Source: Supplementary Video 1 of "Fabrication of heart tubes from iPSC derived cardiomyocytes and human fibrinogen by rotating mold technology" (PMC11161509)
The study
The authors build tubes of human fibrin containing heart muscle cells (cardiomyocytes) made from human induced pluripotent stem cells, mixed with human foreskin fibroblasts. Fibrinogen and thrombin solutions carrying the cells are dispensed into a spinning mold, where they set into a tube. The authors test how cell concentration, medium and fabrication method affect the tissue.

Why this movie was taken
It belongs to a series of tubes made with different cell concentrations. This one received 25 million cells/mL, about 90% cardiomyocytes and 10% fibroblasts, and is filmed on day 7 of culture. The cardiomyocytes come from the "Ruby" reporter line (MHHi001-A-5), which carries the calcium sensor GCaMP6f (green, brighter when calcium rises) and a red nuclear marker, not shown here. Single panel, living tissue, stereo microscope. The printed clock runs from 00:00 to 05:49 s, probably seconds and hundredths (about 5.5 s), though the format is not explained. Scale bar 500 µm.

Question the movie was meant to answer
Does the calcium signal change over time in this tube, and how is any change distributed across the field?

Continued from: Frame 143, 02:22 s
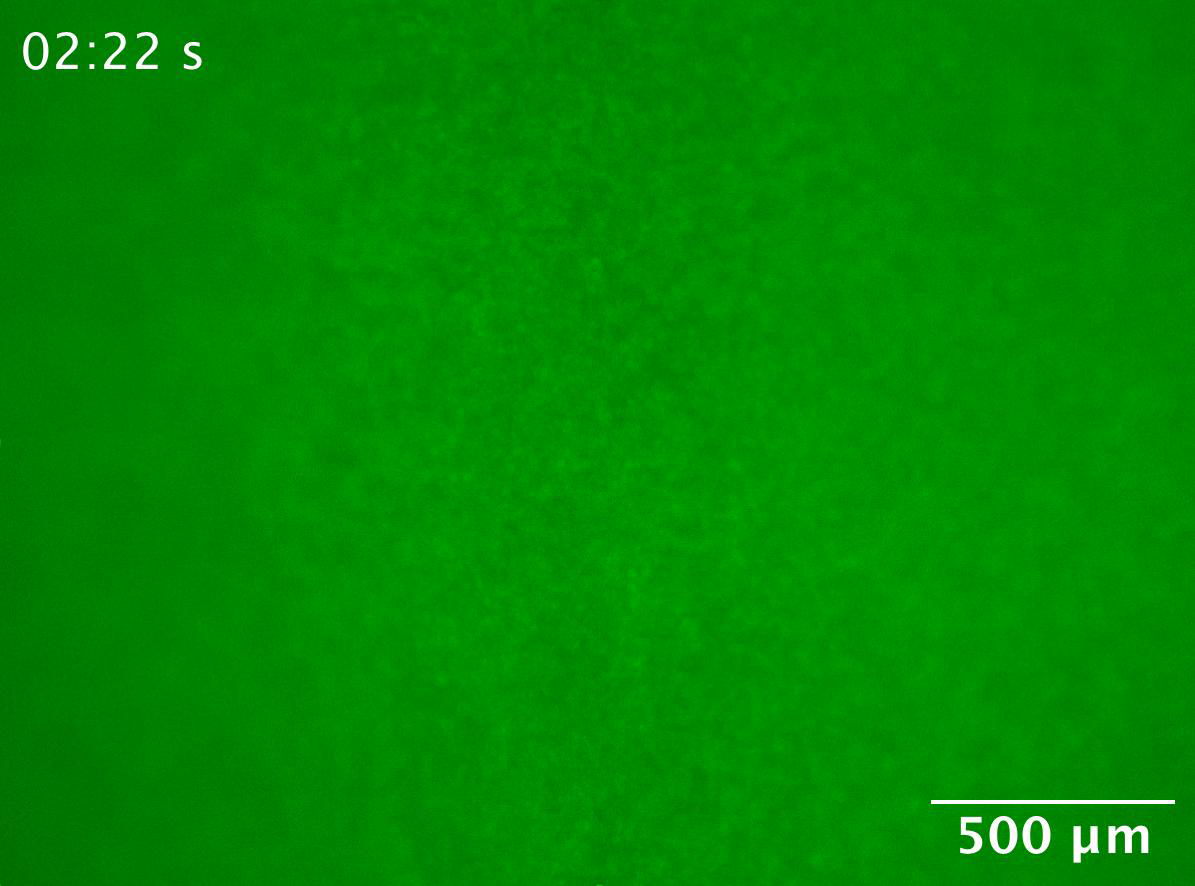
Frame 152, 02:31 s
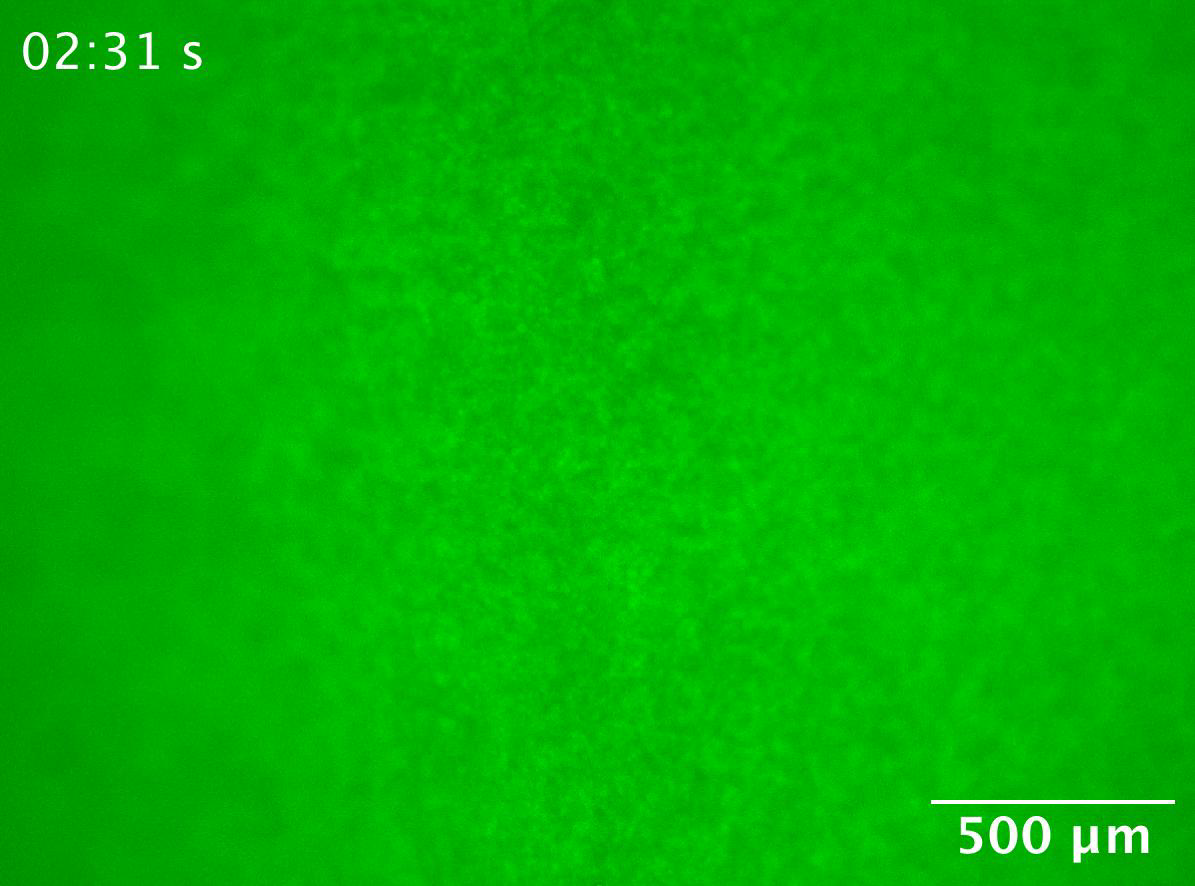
The cardiomyocytes are now well into their second upstroke, so calcium influx and store release probably still far outpace removal. GCaMP6f signal climbs by nearly 30% across the whole wall in one camera refresh of about 0.14 s (sixtieths assumed). The first beat took the same large step between 00:47 and 00:56, and the matching points fall about 1.6 s apart. A repeat at that spacing makes lamp fluctuation an unlikely cause.

Every region brightens, including the blurred flank, so no cell group visibly drops out of this beat and gap-junction coupling remains the likely explanation. The gain is almost even across the wall, about 26–32%, whereas the foot of this rise favoured the flank. The cells opposite have therefore entered the steep part of their own rise, as they did in the first beat. A short delay behind the flank accounts for both images; a larger amplitude at the flank alone would not.

Individual bright specks stay in place as they brighten. Contraction may still lag this calcium rise or be too small to see, and the peak is not yet established.

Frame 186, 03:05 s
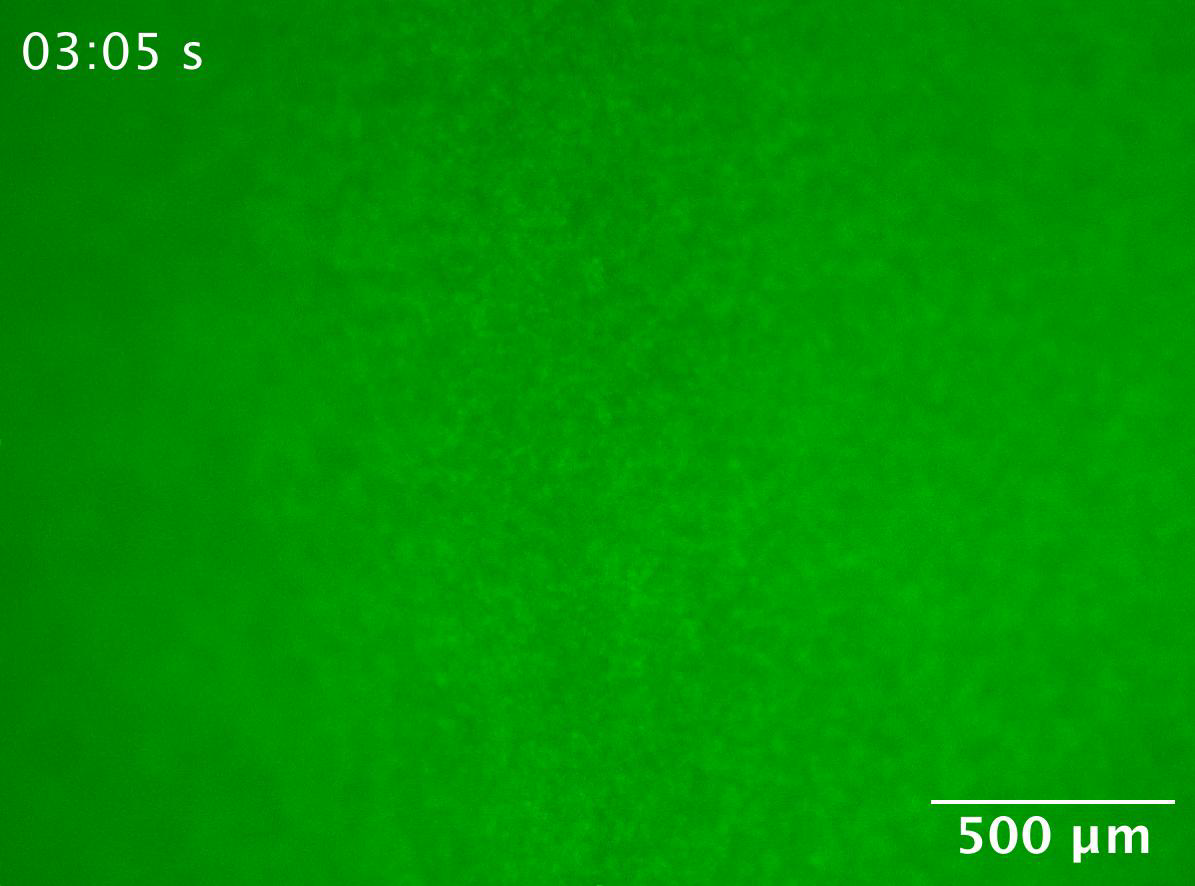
The cardiomyocytes complete their second upstroke and then clear calcium again. GCaMP6f signal reaches its maximum by about 02:40, roughly 0.3 s after the foot of this rise (sixtieths assumed). It then falls in three successive camera images, by about 22% in all by 03:05, so SERCA and sodium-calcium exchange probably dominate throughout and no second release interrupts them. The two peaks are about 1.6 s apart, matching the upstroke spacing, so this rhythm of roughly 38 per minute now rests on two landmarks of the same beat pair.

The blurred flank and adjacent wall lose about 24% from the maximum, the opposite edge about 19%, so the cells that led the rise are again further into the fall. This suits a short conduction delay, with no front resolved. No group drops out, as expected of coupled cells.

Specks hold position past the calcium peak, when contraction would usually appear: any in-plane shift locked to the beat is below about 0.5 µm. Shortening is therefore very small here, or the fibrin restrains it.

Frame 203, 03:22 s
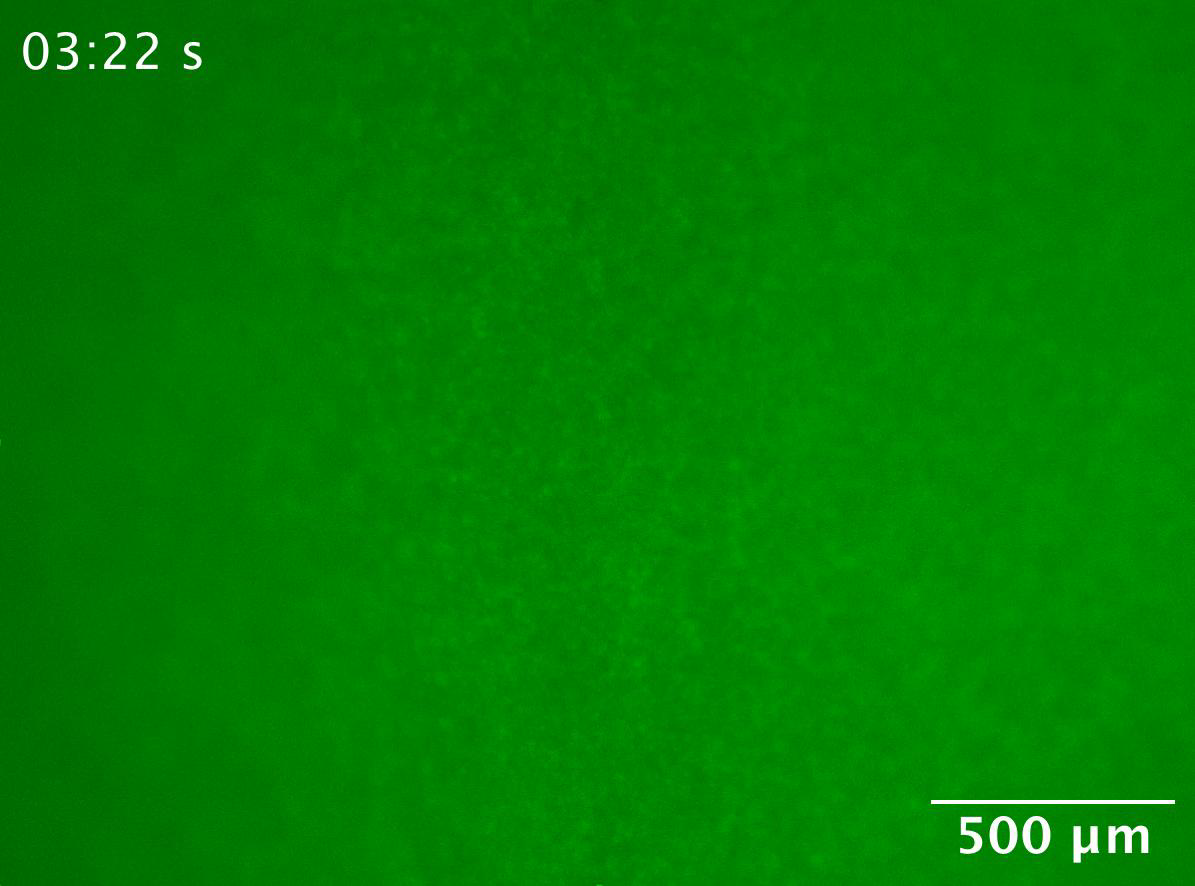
The cardiomyocytes keep clearing calcium from their second transient, and no new release interrupts them. GCaMP6f signal falls in two camera images across the wall, by 7% each, and is lowest at 03:22. That is about 0.7 s after the peak (sixtieths assumed), and its level there matches the first beat at the same stage to within 1%. SERCA and sodium-calcium exchange therefore probably remove calcium at a similar pace from beat to beat, and bleaching is negligible.

The holds between steps come from a camera that refreshes about seven times a second, slower than the clock, so my shortest timings are only approximate. Such sampling cannot film a front crossing 2.4 mm, although a delay can still show as a difference in phase between regions.

The blurred flank and adjacent wall again dim slightly more, leaving the opposite side brighter, consistent with a slightly earlier local cycle. All regions fall together, as expected of coupled cells, and the specks barely move, so I still see no clear relaxation.

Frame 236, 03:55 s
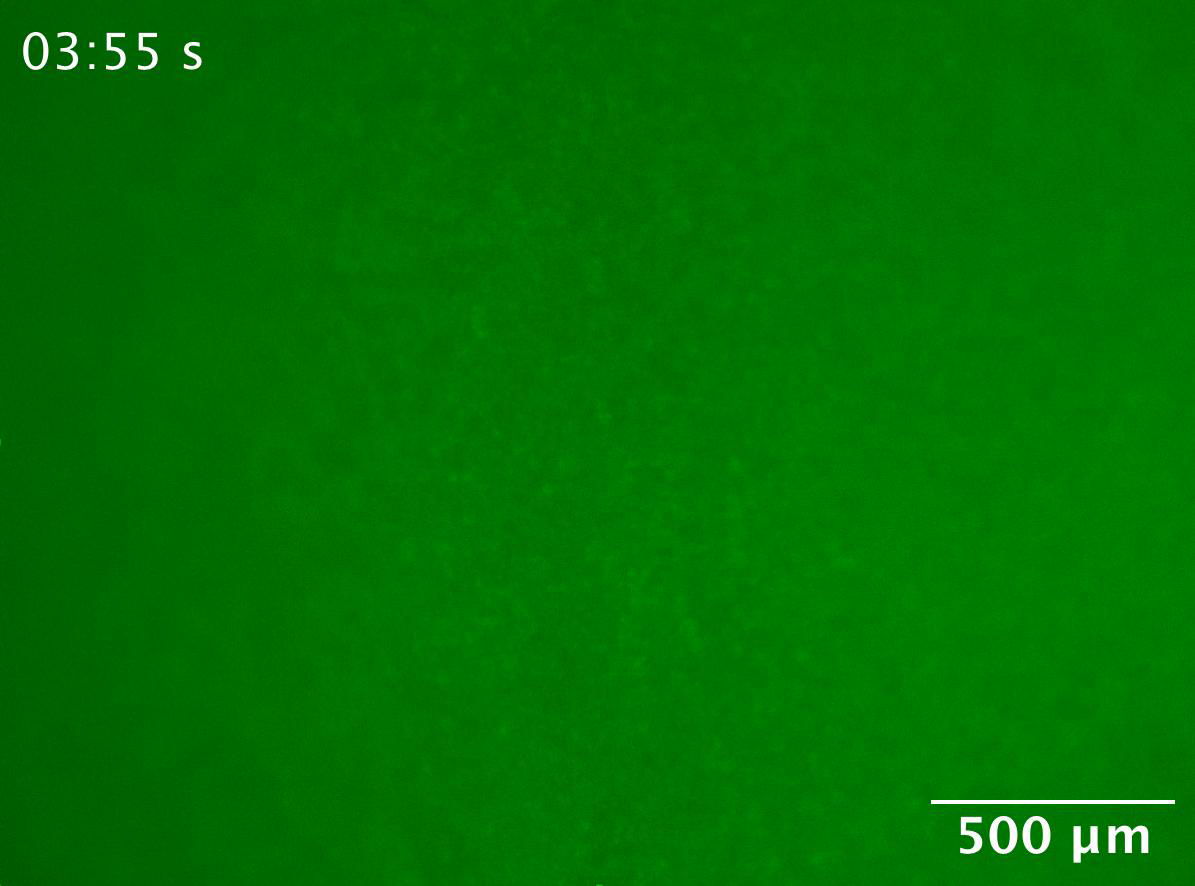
The cardiomyocytes finish their second calcium clearance, and the first of them are probably already turning into the next beat. GCaMP6f signal falls across the whole wall to its lowest level in the image that arrives at 03:48, about 1.2 s after the peak (sixtieths assumed); that same image is still held at 03:55. The first beat reached its minimum at nearly the same stage, so removal takes a similar time in both beats. The remaining glow need not mean raised calcium.

The last step down is uneven. Most of the wall loses 2.2–2.8%, but the loss shrinks toward one end of the blurred flank, to only about 0.6%. At the same stage of the first beat every region lost about 3–4%. Clearance there is unlikely to have run out first, because these regions fell as fast as the rest before. The likelier reading is that calcium release has just begun in that corner, so its new rise cancels part of the fall. This is the end that gained most at the foot of both earlier upstrokes, so excitation probably enters the field from that side.

At the 1.6 s spacing, the next upstroke should be seen near 03:57. Specks hold position, so relaxation remains undetected.

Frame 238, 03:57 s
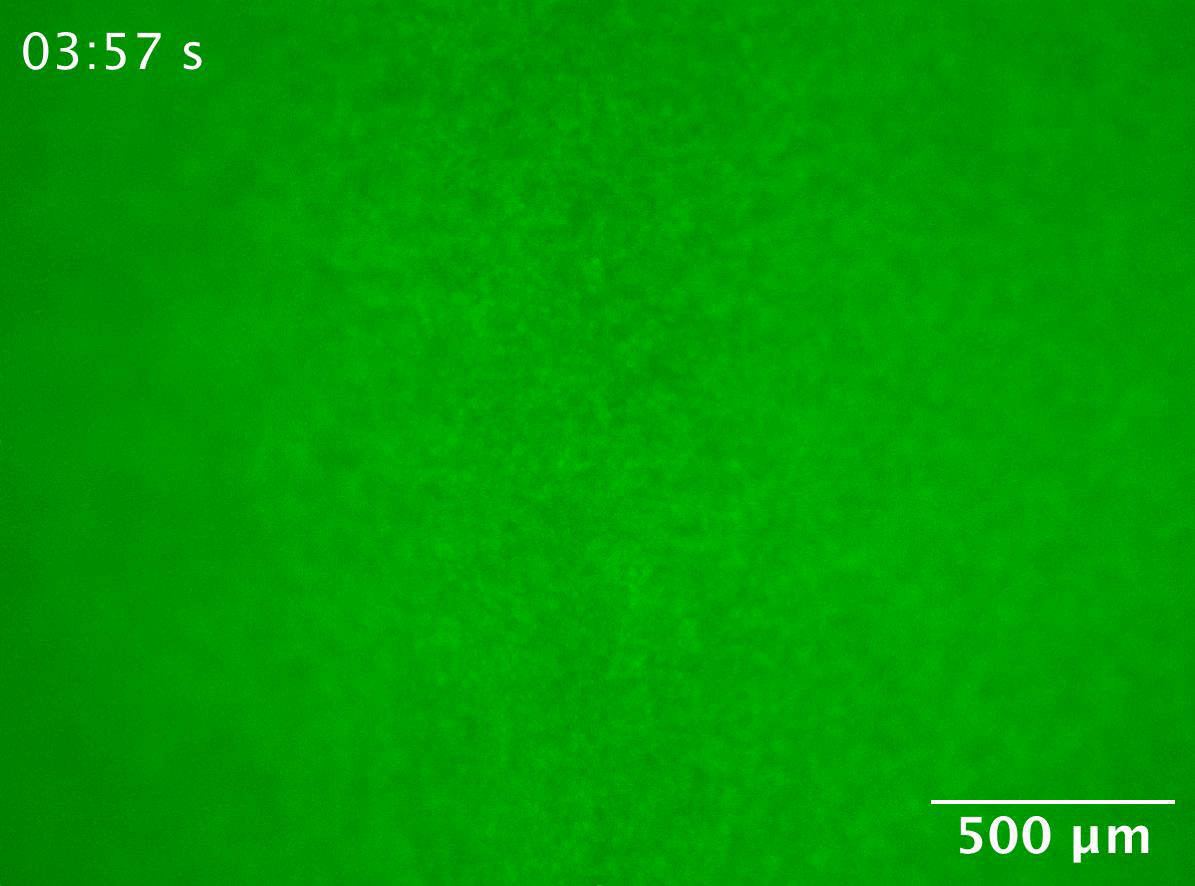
The cardiomyocytes fire a third time, at the moment the earlier beats predicted. GCaMP6f signal jumps by about 37% across the whole wall in one camera refresh of about 0.14 s (sixtieths assumed). L-type calcium entry triggering store release is the probable cause.

The matching images at 00:47, 02:22 and 03:57 are each about 1.6 s apart, but this one catches the rise further along: the gain over the trough was about 16% and 23% in the first two beats. The equal spacing therefore partly reflects the camera's own refresh. Allowing for that, the intervals are nearer 1.5–1.6 s, or roughly 38–40 per minute. Such regularity suggests one dominant pacemaker driving coupled cells; fibrin tissues of human stem-cell cardiomyocytes are known to beat spontaneously at 40–70 per minute (PMC3197640). This movie cannot exclude external pacing.

The blurred flank and adjacent wall gain about 40%, the opposite edge about 29%. The flank leads for the third time, and the imbalance is smaller because the rise is caught later, as a fixed short delay would produce. No silent group is visible. Individual specks brighten in place, so no contraction is detectable yet, and the peak is probably still to come.

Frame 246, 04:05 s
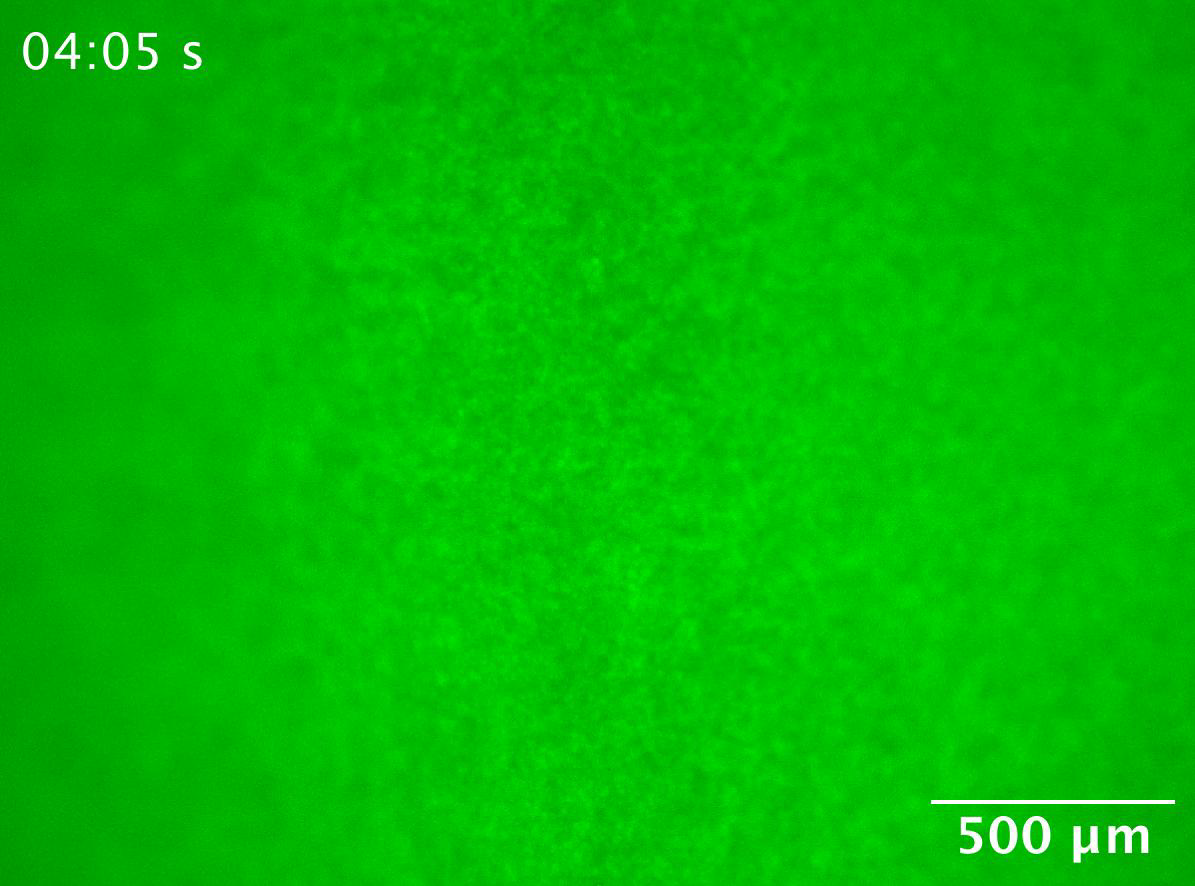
The cardiomyocytes are in the steep part of their third upstroke, with calcium influx and store release probably still outpacing SERCA and sodium-calcium exchange. GCaMP6f signal climbs by about 19% across the whole wall in a single camera refresh by 04:05. The preceding hold is the camera repeating an image for about 0.14 s (sixtieths assumed), not calcium pausing and then surging.

Regularity can therefore be judged only to within several hundredths of a second, so small beat-to-beat variation would be hidden.

All three recorded upstrokes now show a second large gain after the foot, so the release sequence repeats. The gain is again nearly even, about 17–21% in every region including the flank, after a foot that favoured the flank. A stable short delay between the flank and the opposite side, repeated in each beat, explains this better than a stronger local release or chance. No patch stays silent, as expected of coupled cells, and specks brighten in place without detectable contraction.

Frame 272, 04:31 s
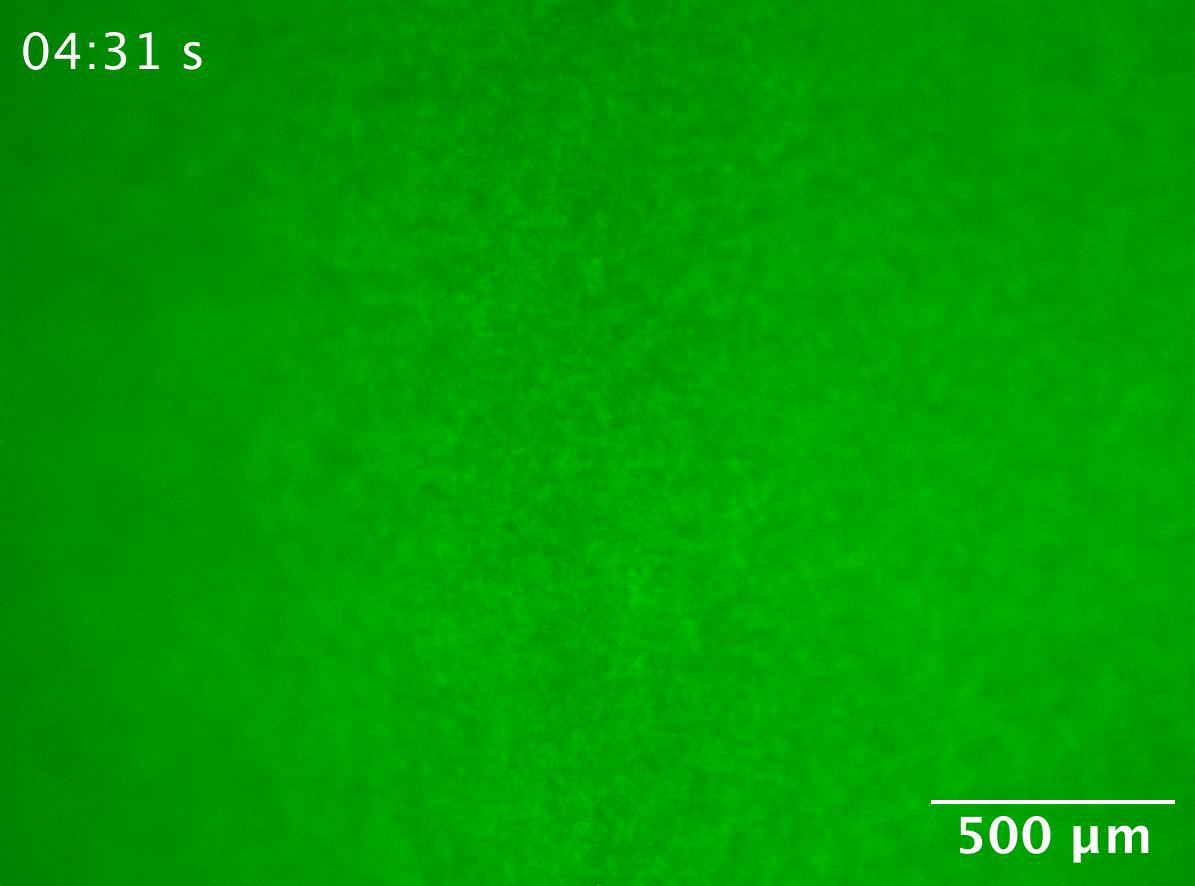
The cardiomyocytes top out their third calcium transient and turn back into clearance, so SERCA and sodium-calcium exchange have probably overtaken influx and store release again. GCaMP6f signal rises only slightly after 04:05, is near its maximum at 04:14 to 04:18, then falls across the whole wall by 04:27 and further by 04:31. That broad maximum comes about 0.3 s after the foot of the rise (sixtieths assumed) and about 1.6 s after the second peak. Upstroke and peak therefore repeat together within the camera's roughly 0.1 s limit, as expected if each beat starts from similarly recovered channels and stores.

The blurred flank and adjacent wall again dim most, leaving the opposite side relatively brighter. A stable early or fast local response still fits, although larger local amplitude remains possible. No group stays bright or fires separately, in keeping with coupling. Bright specks keep their positions through the peak and early decline, so this third beat also gives no clear evidence of shortening.

